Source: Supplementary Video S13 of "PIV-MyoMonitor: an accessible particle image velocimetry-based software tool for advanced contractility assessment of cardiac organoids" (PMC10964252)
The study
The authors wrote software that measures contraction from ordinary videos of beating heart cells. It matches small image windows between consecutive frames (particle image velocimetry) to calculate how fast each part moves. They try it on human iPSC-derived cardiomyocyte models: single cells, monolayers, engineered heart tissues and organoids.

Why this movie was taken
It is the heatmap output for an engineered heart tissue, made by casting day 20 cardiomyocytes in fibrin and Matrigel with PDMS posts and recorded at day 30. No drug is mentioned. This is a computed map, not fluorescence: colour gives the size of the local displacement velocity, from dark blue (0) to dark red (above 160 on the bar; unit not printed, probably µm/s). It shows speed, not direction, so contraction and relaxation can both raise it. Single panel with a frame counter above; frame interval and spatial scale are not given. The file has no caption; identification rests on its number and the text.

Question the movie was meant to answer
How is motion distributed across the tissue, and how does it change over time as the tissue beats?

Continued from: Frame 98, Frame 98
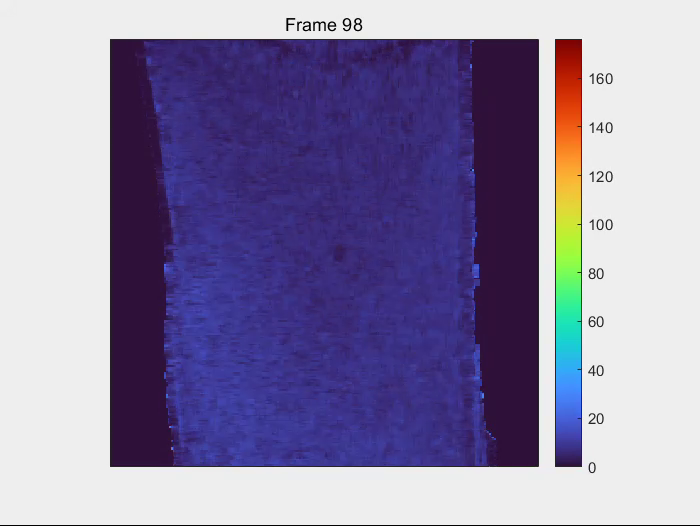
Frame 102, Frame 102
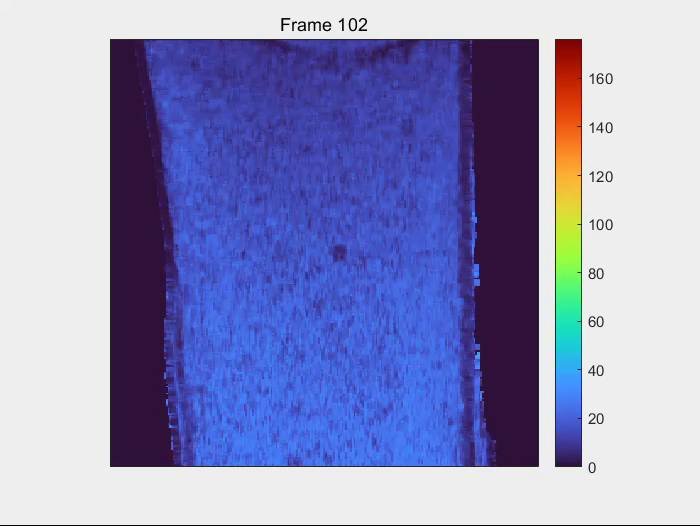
The muscle strip comes almost to rest in diastole and then sways sideways once more. Nearly all of it falls below about 5–7 in one frame interval, leaving faint motion along one flank; the tissue is at its resting length and width in the companion video. Speed then rises to roughly 5–8, then 6–11, and finally 11–15 near the curved boundary and 22–27 at the far end.

Damped rocking should shrink with each swing, so this larger movement may have received new energy, but it need not come from cross-bridges: the companion video shows sideways motion with a small lengthwise part and no shortening. Movement of the dish or medium, or exchange of elastic energy between posts and strip, could cause it. The mismatched band appears first at the curved boundary and then strengthens along both long edges, in keeping with mainly sideways displacement. The smooth rise toward the far end fits a strip pivoting near its probable post.

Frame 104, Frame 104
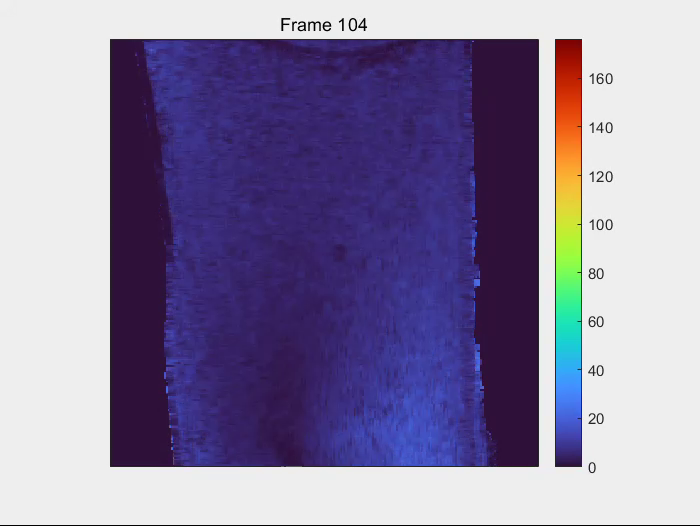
The muscle strip ends its sway without a beat. It brakes as a unit from about 11–25 to 6–14, keeping the same rise toward the far end, and the companion video shows no shortening or narrowing, so the tissue is probably still in diastole.

In the next interval the strip stops moving as one body and most of it falls to about 4–10. A nearly still band forms lengthwise at the far end, off-centre, while one flank there keeps about 11–16 and the other roughly 5–9. The mismatched bands along the long edges fade, suggesting that sideways sway has mostly ended. The flanks may be edging toward each other, as at the start of the two earlier contractions, or the strip may only be bending or rotating; the motion is too small in the companion video to settle its direction. A silent strip of cardiomyocytes is unlikely. If the earlier 49-frame interval holds, the next contraction is due about now.

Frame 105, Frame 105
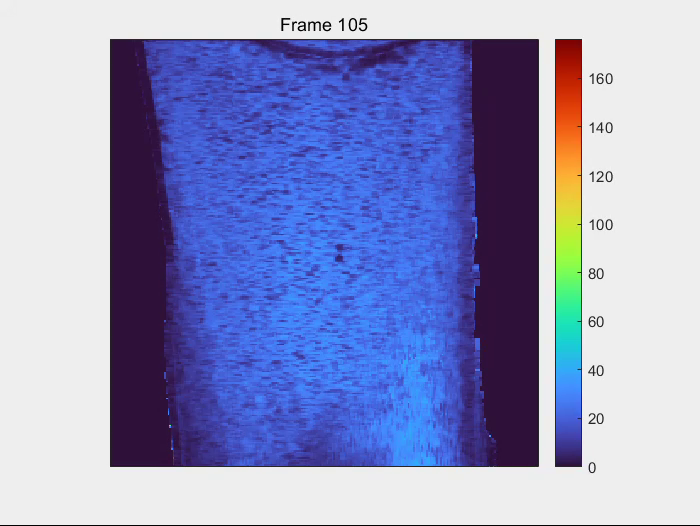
The muscle strip starts a third contraction. Within one frame interval most of the tissue rises from about 4–10 to 15–27, and one far-end flank from about 11–16 to 27–35. In the companion video the tissue moves along the strip away from the curved boundary, while the far-end flanks begin to draw toward each other, narrowing the interior by about 0.07% in one interval. Earlier sways moved the strip at similar or higher speed without such narrowing, so newly recruited cross-bridges are the better explanation.

The onset comes 49 frames after the one at frame 56, which itself came 49 frames after frame 7. Two equal intervals suggest a steady rhythm, either external pacing or a regular pacemaker-like cell population. Most of the far-end still band now moves, and the slowest tissue lies along the opposite flank, so the band was a temporary null, not silent cardiomyocytes. Mismatched bands at the curved boundary and along the long edges fit combined lengthwise and sideways motion. The whole visible strip responds within one frame interval, so no activation front is resolved.

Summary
In this strip of human iPSC-derived cardiomyocytes, action potentials release calcium, myosin shortens the muscle against flexible PDMS posts, and bent posts and stretched matrix help re-lengthen it. The map shows only the resulting speed, but the paper's companion brightfield video of the same tissue (Video 12) matches it frame for frame and adds direction. Together they show a regular beat under irregular sway. Frames 1–6 are sway between beats. Contraction begins at frame 7: the far-end flanks draw together and tissue beside the curved boundary, probably near a post, is pulled along the strip, at up to 55–70. Shortening peaks near frames 17–20, at about 0.5% lengthwise and 0.9% across, and relaxation and recoil fill frames 21–40, including the strong 70–75 pulse at frame 33. After a swinging rest, the second contraction starts at frame 56, peaks near frames 66–69 and relaxes through frame 87. Frames 88–104 are again rest with sway, and the third contraction starts at frame 105. Later in the film, contractions start near frames 155 and 204, so beats recur every 49–50 frames.

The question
The movie answers this partly on its own and well with its companion. Motion is uneven and its pattern follows the phase of the beat. In contraction, flanks converge on a slow far-end patch while the post end moves fast (frames 9, 57, 59). In relaxation, flanks separate, the post end recoils (frames 25, 75), and the strip then returns and turns with one flank leading (frames 33, 81). At rest, speed is mostly even or rises smoothly away from the post (frames 1, 47, 88). Median speed averages about 30 in contraction, 22 in relaxation and 13 at rest, but a sway at rest can reach 38, so speed alone does not mark beats reliably. No activation front is resolved, and without frame interval or an electrical or calcium signal the beat rate and its trigger remain unknown.

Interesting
First, sideways sway rides on the beat and often dominates the map: the pulses at frames 62 and 67 are a swing out and back. The part that does not repeat from beat to beat grows roughly twofold from the post end to the far end, so uniform movement of the dish alone would not explain it; free swinging on the posts might. I am fairly confident that it is sway, less so of its source. A fixed reference mark and blebbistatin to block myosin would test it.

Second, near-still zones wander and later move. In contraction and relaxation they are points toward or away from which muscle moves, and otherwise pivots of rotation, not silent cardiomyocytes. I am confident of the motion. Calcium imaging should show normal transients inside them.

Third, the tissue regains its width in about 10 frames but its length in about 25, and it turns as it recoils, repeatably over the beats. Post load, viscous matrix or uneven fibre alignment could cause this; my confidence in any one is low. Changing post stiffness and mapping fibre alignment would separate them. Direction-resolved strain would be a better beat readout than speed in this tissue: the strain repeats almost exactly every 49–50 frames, while the speed repeats only moderately.

